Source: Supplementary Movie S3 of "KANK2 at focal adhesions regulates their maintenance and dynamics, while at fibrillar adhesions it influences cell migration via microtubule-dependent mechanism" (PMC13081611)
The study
The authors examine human melanoma RPMI-7951 cells in long-term culture on uncoated surfaces. They ask which integrin adhesions these cells use (focal adhesions at the cell edge, fibrillar adhesions in the centre), where the adaptor proteins talin1, talin2 and KANK2 sit in them, and what each does for adhesions, microtubules and migration, using siRNA knockdown.

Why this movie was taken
It is one of four matching movies (control, talin2, integrin α5 or KANK2 siRNA) used to measure microtubule growth. This one shows cells transfected with siRNA against integrin α5. The cells stably express EB3 fused to Dendra2 (green), which binds the growing tips of microtubules. Single panel, live confocal imaging, 63× oil objective, 3.5× zoom, 48 h after transfection; the methods give one image every 33 s for about 5 min. The file has 10 frames, about 9 of them distinct. No clock is printed; the scale bar is unlabelled and its length is not stated. The control is a separate movie.

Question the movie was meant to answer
How do microtubule tips move in cells lacking integrin α5, and how fast do they grow?

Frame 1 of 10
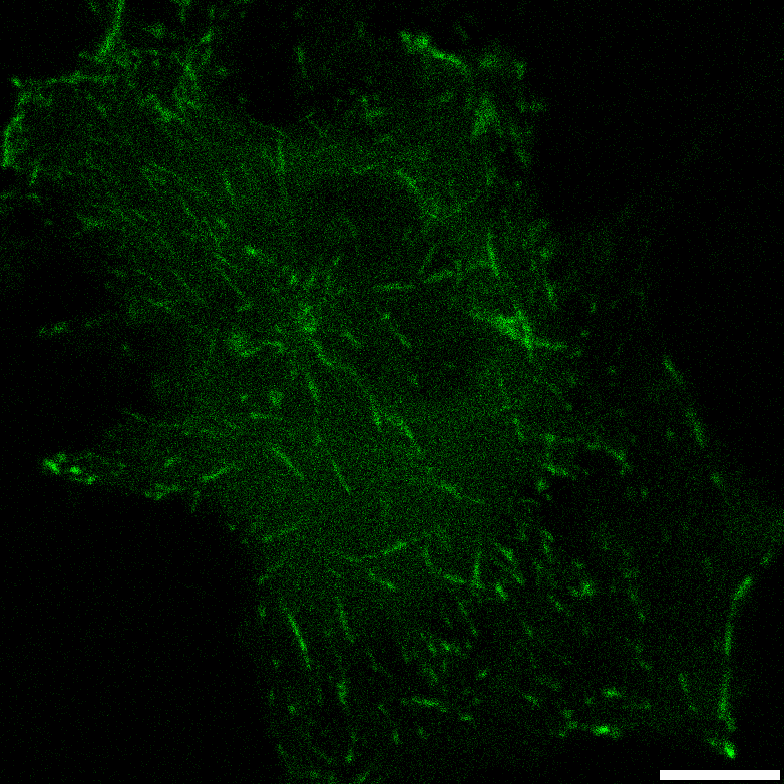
Microtubules in this spread melanoma cell are growing in many places at once. Each carries GTP-tubulin at its growing plus end, where EB3-Dendra2 binds, and EB3 leaves as the older lattice hydrolyses its GTP. The short streaks are therefore growing tips, while the diffuse haze is mostly unbound EB3. Several streaks fan out from a bright focus beside a dim, rounded area, probably the centrosome next to the nucleus. Others lie throughout the cytoplasm and out to the margin, many roughly radial but some oblique. Longer, fainter lines suggest some EB3 along the lattice, as can happen when it is overexpressed. The bright bands along the edges and at the protrusion tips could be tips running along the cortex or EB3 gathered in folded or thicker margin.

Integrin α5 pairs with β1 to bind fibronectin, typically in fibrillar adhesions. In other cells, talin recruits KANK proteins, which link adhesions to cortical complexes that capture and stabilise microtubules. Knocking down α5 tests whether that link affects growth here. A single frame shows tips in a growing state but gives no direction or speed, and any knockdown effect needs the control movie. At 33 s intervals, typical tips would travel several micrometres between images, so matching individual tips will be difficult.

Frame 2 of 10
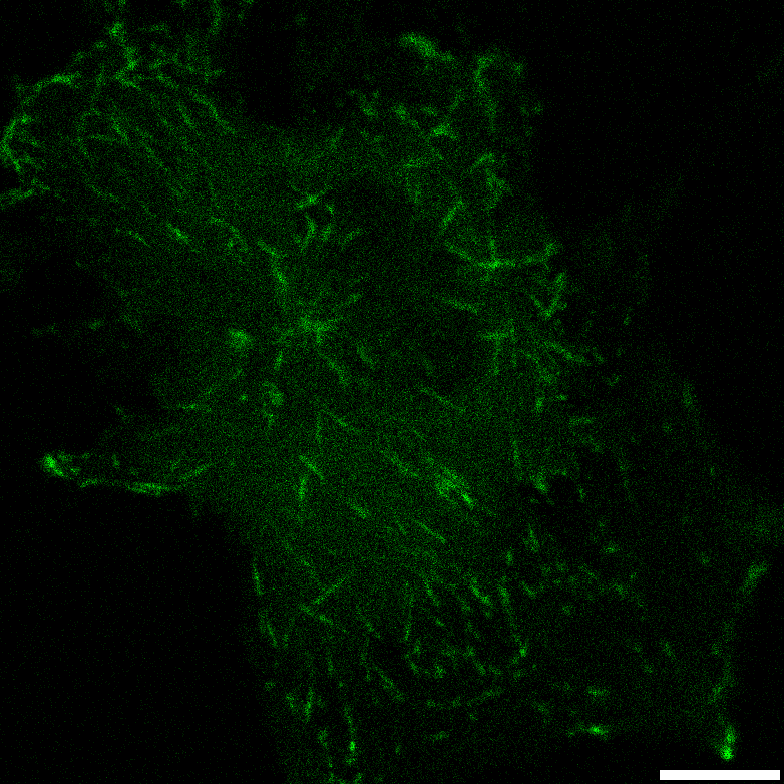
Almost the whole population of growing tips has turned over, while the cell's outline has hardly changed. The central focus stays in place with streaks radiating from it in several directions, which strengthens its identification as the centrosome, still nucleating or anchoring growing microtubules after α5 siRNA. EB3 sites on a tip typically last only seconds, so after about 33 s each streak marks newly added lattice. Old tips have moved on or stopped growing, and I can't pair them reliably enough for a speed.

The dense clump on the far side of the nucleus has dispersed and new crossings have appeared elsewhere, so it was probably several tips converging briefly. The long band on one lateral edge has broken into pieces and lost about half of its EB3, favouring tips running along the cortex there over a fixed fold. Bright protrusion ends persist, through either repeated tip arrival or thicker cytoplasm. Two rounded patches near the centrosome also stay put, unlike growing tips, and may be EB3 on an organelle or an aggregate.

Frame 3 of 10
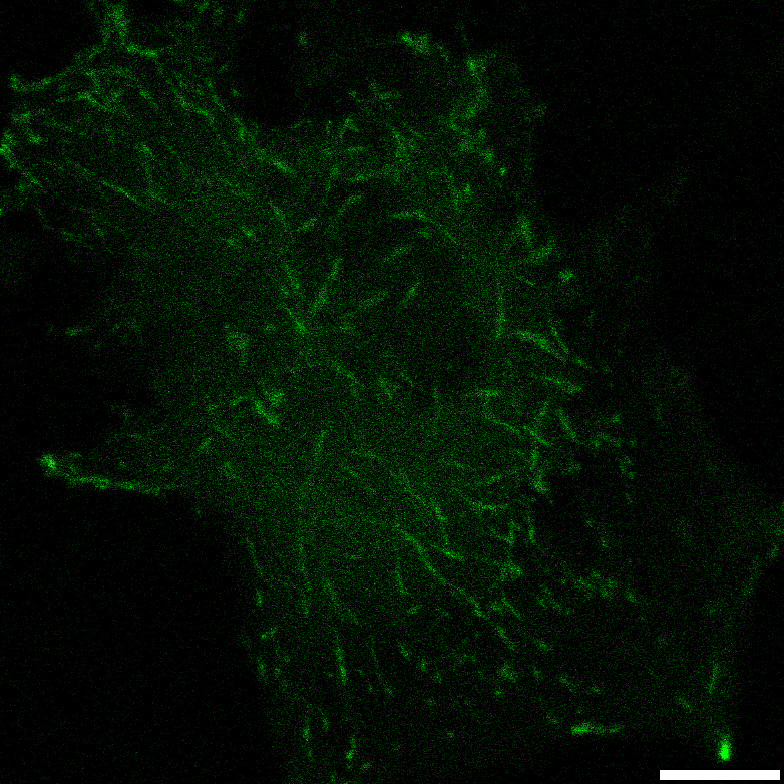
Microtubules keep growing from the centrosome, and this interval replaces nearly every tip again without slowing in any way I can see. As a population, the streaks reappear farther out along their own lines than they lay before, so most growth is directed away from the cell centre. The centrosomal focus is dimmer and more compact than before, but distinct streaks still point outward from it, several lying over the edge of the dim nuclear area. Another tip follows a curve along the nucleus's far margin, so the nucleus probably deflects some microtubules while others pass above or below it.

The star-shaped junction on the nucleus's far side has gone, which suggests a chance crossing rather than a second organising centre. Toward the lower cell body, a long, broken line of EB3 probably marks several tips following one another along a shared track, though lattice-bound EB3 could look similar.

EB3 still collects at the protrusion ends and along the thin band beside one of them, including one very bright, compact end. Persistence through two turnovers favours repeated tip arrival, stalled tips or thick cytoplasm over a single passing tip. α5 depletion has therefore not abolished growth to the periphery, but speed remains unmeasured.

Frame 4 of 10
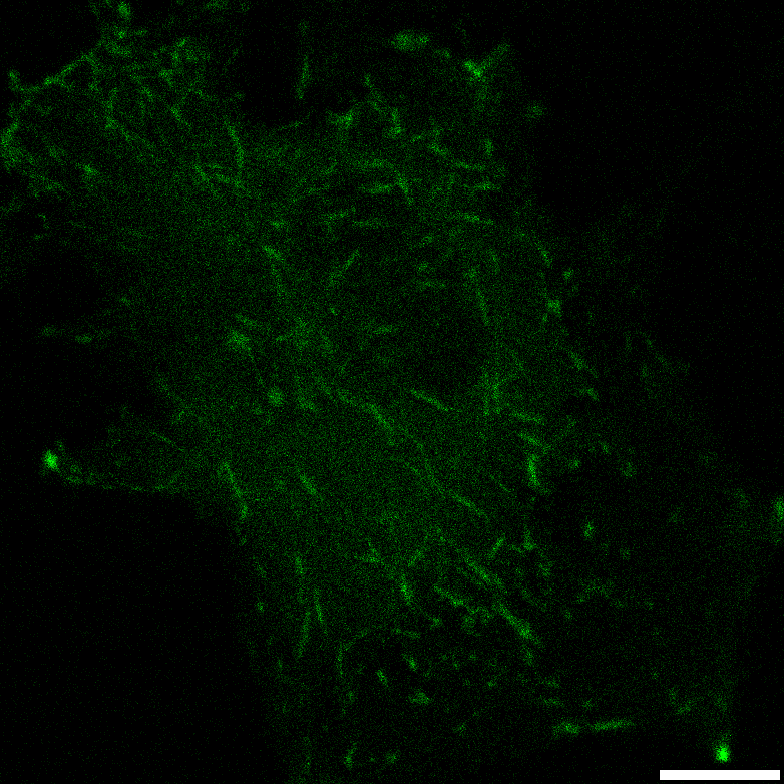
Microtubule growth continues at a similar density, and the tips now show a clearer long-range order. A broken, gently bending series of EB3 streaks runs from just below the centrosome toward the lower cell body, with more streaks further out in roughly the same direction. These probably mark several microtubules growing outward within a loosely aligned array. The long line in the last note has dispersed, and the new streaks lie beside it rather than on it. That weakens my suggestion of one shared track and argues against stable lattice-bound EB3 there.

The centrosomal focus is now a diffuse patch with few distinct rays. Fewer tips may be emerging at this moment, but a small focal shift could look the same. The two rounded patches nearby persist, although the streak beside one has gone, so they still behave unlike tips.

At the margin, EB3 now forms a more continuous line along the upper lobe while the band beside the lateral protrusion thins, consistent with changing tip traffic along the cortex. The protrusion ends stay bright.

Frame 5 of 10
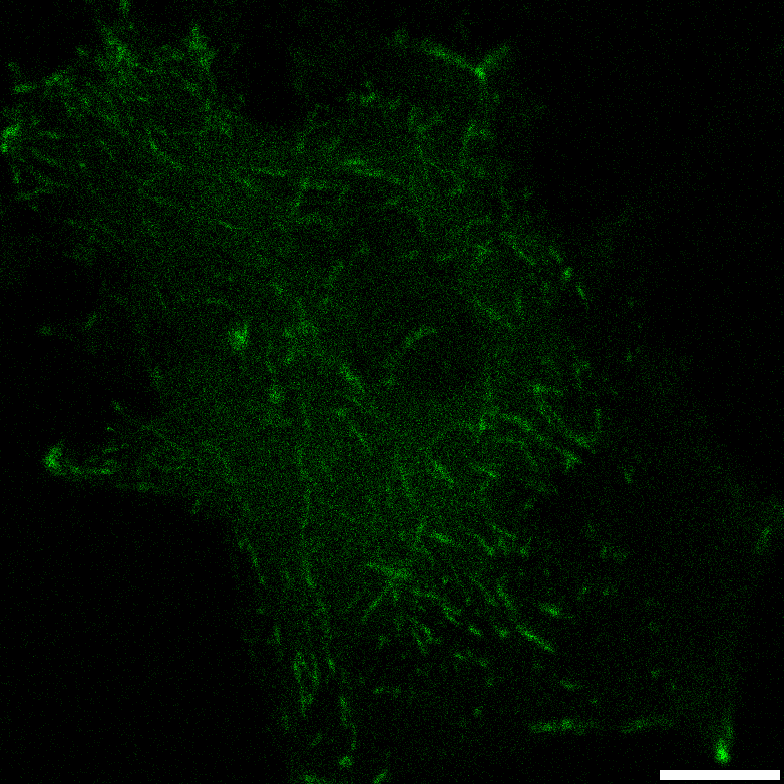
Microtubule growth is now most orderly toward the lower cell body. Many short EB3 streaks lie side by side there, pointing from the cell centre toward the margin, while the long series below the centrosome has broken up. Its replacement by separate tips supports an aligned array rather than one stable track. Near the array's outer end, a bright streak lies along the line of one seen in the last interval, but roughly 1 µm farther out, so it may be the same tip growing slowly. A second file of tips now runs down the opposite flank into the lower extension, so several parallel routes are in use. Among them is a new star-shaped crossing, probably a chance meeting of tips like the earlier ones.

A curved streak now crosses the dim nuclear area, showing that some microtubules pass over or under the nucleus. In the upper lobe, the cortical line has given way to shorter streaks, many of them facing outward, which fits tip traffic better than a fixed fold.

EB3 now curves around the end of the lateral protrusion, perhaps because tips bend on reaching the membrane. On the opposite side of the cell the compact corner stays bright, but a spot farther up the same margin has dimmed, so not every marginal spot holds EB3 steadily. The EB3 line on the lower edge has reached further toward that corner, as tips running along the cortex would.

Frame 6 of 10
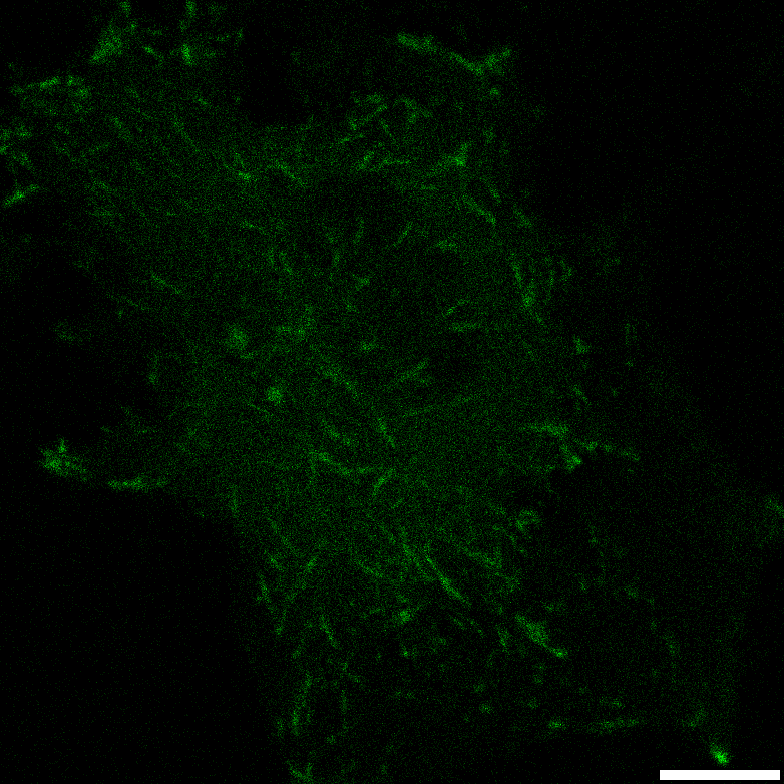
Microtubules keep growing, but the lower array is less crowded and most of its tips have been replaced. Several longer streaks still point from the cell centre toward the lower margin, so the array keeps its orientation while individual tips come and go. The star-shaped crossing there has dispersed, as expected of a chance meeting.

Near the outer end of this array, the bright streak keeps its line and angle, and its outer end has moved outward by roughly another 1 µm. Two similar steps in a row make one slowly growing tip the simplest reading. A paused tip should not advance and would usually lose its EB3, while a second microtubule following the same route remains possible at 33 s sampling.

More short streaks now overlie the nuclear area, supporting growth above or below the nucleus. In the lateral protrusion, the curved line has split into an end cluster and a separate streak along its edge, consistent with changing tip traffic. Growth still reaches the periphery after α5 siRNA.

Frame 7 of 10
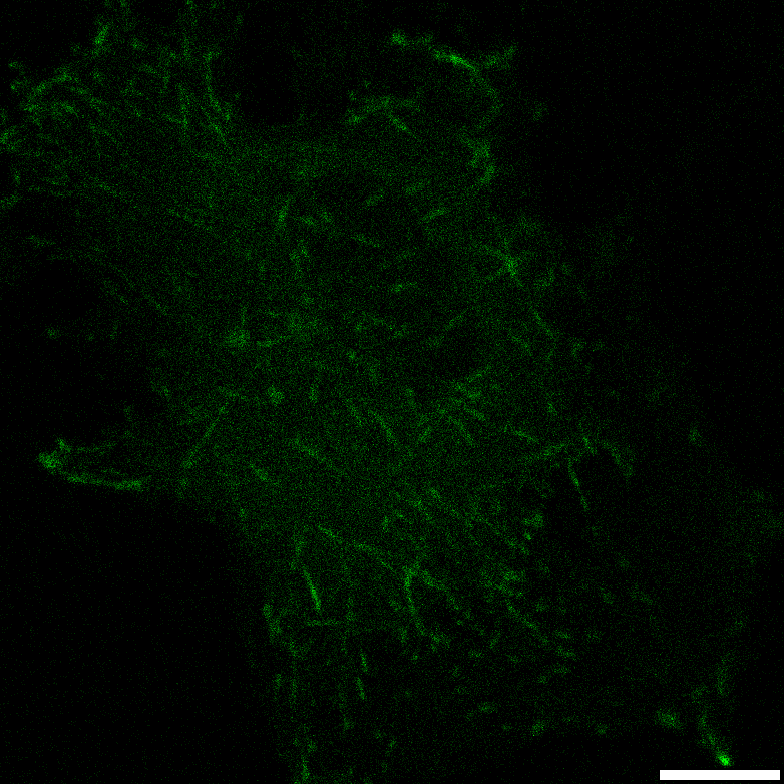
Microtubule tips have turned over again, and the lower array is now less strictly parallel. One long, broken EB3 line slants across it to a junction where two streaks diverge toward the margin, and a short streak nearby lies crosswise. Microtubules crossing or being deflected could explain this, as could branching nucleation, but one image cannot separate them. The bright streak that had been advancing near the array's outer end is now only a faint line on the same route, with its end hardly farther out. That fits a tip that has slowed or stopped near the edge of the thick cytoplasm and is losing its EB3, though it may have left the focal plane.

EB3 now follows both edges of the lateral protrusion back from its bright end, so tips probably bend and grow along the cortex there, while the upper lobe's margin carries less EB3 than before. A star-shaped cluster has formed beyond the nucleus within about 1 µm of the one seen at 33 s. Its return to nearly the same place makes pure chance less certain, and microtubules may be guided through a common crossing there, but two sightings don't show an organising centre. The centrosomal focus remains diffuse, while the two rounded patches persist. Growth therefore continues in the centre and at the edge after α5 siRNA.

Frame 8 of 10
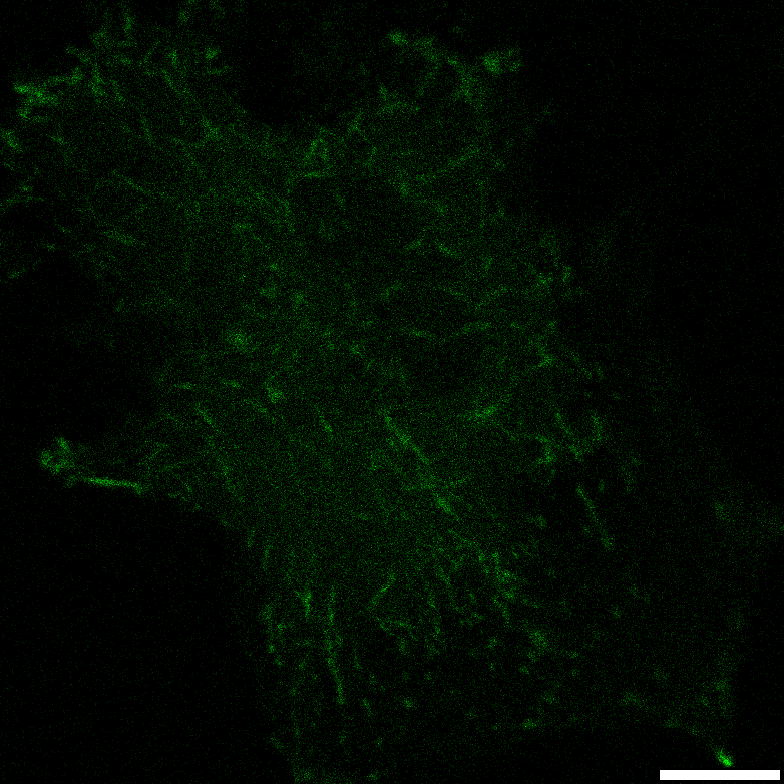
Microtubules remain in active growth, and the array from the cell centre to the lower cell body has realigned. A long, broken EB3 line now starts beside the lower end of the nucleus, roughly 8 µm from the centrosome, and runs obliquely toward the margin, with shorter streaks continuing its course. It is too long for one ordinary tip, so several microtubules are probably growing in file or in a loose bundle. Earlier series, in the first image and again at 99 s, followed partly the same path, which suggests a route used repeatedly. The slanting line and diverging streaks of the last interval have gone. Crossing tips explain that simply, but branching isn't excluded, because EB3 marks tips rather than branch points.

On the nucleus's far side, the star-shaped cluster has dispersed. Near it, a streak now lies farther outward at a similar angle to an earlier one, possibly the same growing tip, but the match is too uncertain for a speed.

In the lateral protrusion, EB3 remains at the end and along one edge but has faded from the other, and the upper lobe's cortical line has fragmented, again consistent with changing tip traffic.

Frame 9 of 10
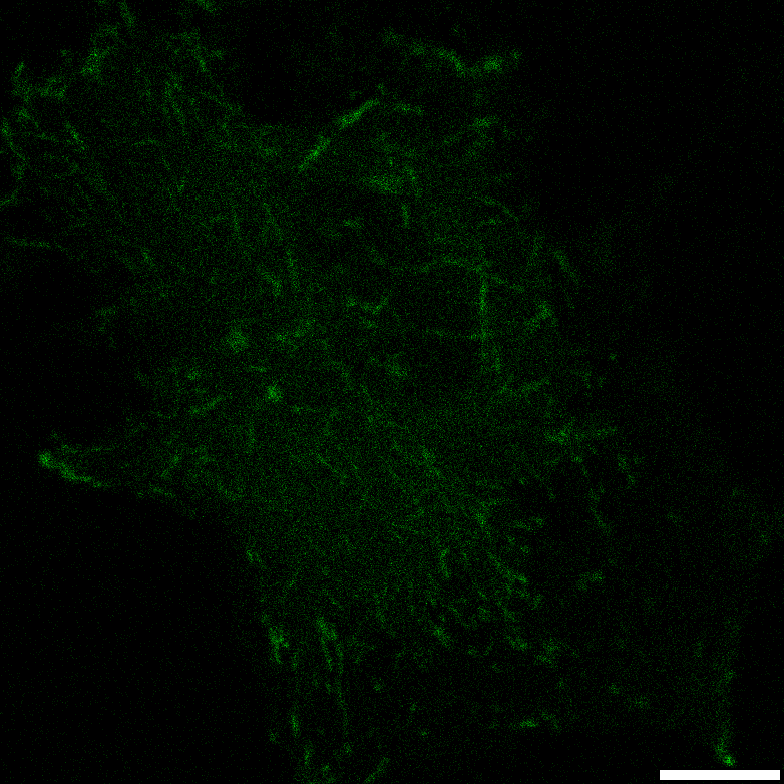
Microtubules keep growing at a broadly similar density, but the long oblique file below the centrosome has broken up. Short EB3 streaks remain along its course and continue toward the lower margin, as expected if separate tips were travelling a shared route. Stable EB3 along one lattice would probably have left the line intact.

The strongest change is near the concave margin between the upper lobe and the neighbouring protrusion. Two bright streaks, each about 3 µm long, now lie end to end there. The inner one runs obliquely through the cytoplasm from about 2.5 µm inside the cell, where a weaker streak lay in the last interval, and the outer one reaches and follows the edge. They are probably two tips growing in file out to the cortex and bending along it. Another long streak runs nearly straight along the nucleus's far margin, and only fainter ones cross the nuclear region itself.

In the lateral protrusion, EB3 again follows both edges back from a more compact end, so cortical routes seem to be reused. The two rounded patches near the centrosome persist while tips around them change, still unlike growing ends. Growth remains active after α5 siRNA, but its speed cannot be read from this interval.

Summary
Microtubules in this α5-depleted cell kept growing for the whole recording, about 4.4 min (frames 1–9 at 33 s). EB3-Dendra2 prefers newly added lattice, so its short streaks mark growing ends. Most were replaced in every interval while the cell outline barely moved.

At 0–66 s tips radiated from a focus beside the nucleus, probably the centrosome; from about 99 s that focus was diffuse. Tips pointing toward the lower margin formed an aligned array, clearest at about 132 s. The array loosened by 198 s, partly realigned at 231 s and broke up again by 264 s. Other streaks crossed the nuclear region, passing above or below it. Along the cortex EB3 lines came and went: one lateral band lost about half of its signal by 33 s and most of it by 66 s, and streaks ran out to a concave edge at 264 s. Some protrusion ends stayed bright throughout. Total signal fell by about 40%, probably by bleaching, so fainter late tips need not mean less growth.

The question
Partly. Tips remain widespread after α5 siRNA: near the centrosome, in outward-oriented arrays, around the nucleus and along the edge. Frames 1 and 3 best show radial organisation, frame 5 the array, and frames 7 and 9 cortical streaks. Movement is mainly outward: in all eight intervals, streaks reappeared farther from the centrosome along their own axes.

Growth speed is only roughly bounded. The typical outward shift was about 2–2.5 µm per 33 s (near 4 µm/min), with a broad spread of about 1–4 µm. This assumes a field of about 53 µm, expected for this objective and zoom on the Leica confocal the group used before (PMC10353188). Faster tips are harder to match, so the figure may be low. One bright tip in the array could be followed for three frames (99–165 s), advancing about 1 µm per interval before it dimmed.

Whether α5 loss changes growth stays open. In MDA-MB-435S melanoma cells, disrupting the talin2–KANK2 link sped growth (PMC10353188). Here the control movie's cell is brighter, with long EB3 lines that persist between frames, probably lattice binding. Its slower change could reflect expression level rather than α5, and one cell per condition shows neither variation nor knockdown efficiency.

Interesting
EB3 persists at two protrusion ends, the lateral one and the lower corner on the opposite side, in all frames. Repeated arrival of tips, guided by cortical capture that does not need α5, could explain this, as could thick cytoplasm. Moderately sure of the persistence, unsure of the cause. Imaging every 1–2 s with a membrane or volume marker, plus KANK2 or cortical-complex staining, would separate these.

A star-shaped meeting of streaks formed beyond the nucleus at 33 s and again at 198 s, about 1 µm away. Chance, or guidance through a common crossing, could explain it. Low confidence. Faster EB3 imaging with tubulin and Golgi markers would test it.

The broad lower lamella beside the aligned array contains few tips, although its outer edge carries EB3. Microtubules might be turned back or stop growing there, or the region may be thin, out of focus or part of a neighbouring cell. Low confidence. Tubulin, actin and membrane labelling in z-stacks, compared with control cells, would test it.

Two rounded EB3 patches near the centrosome keep their places from 0 to 264 s. They could be aggregates, organelle-associated EB3 or autofluorescence. Fairly sure they are not tips. Photobleaching recovery, nocodazole, organelle markers and untransfected cells would help.

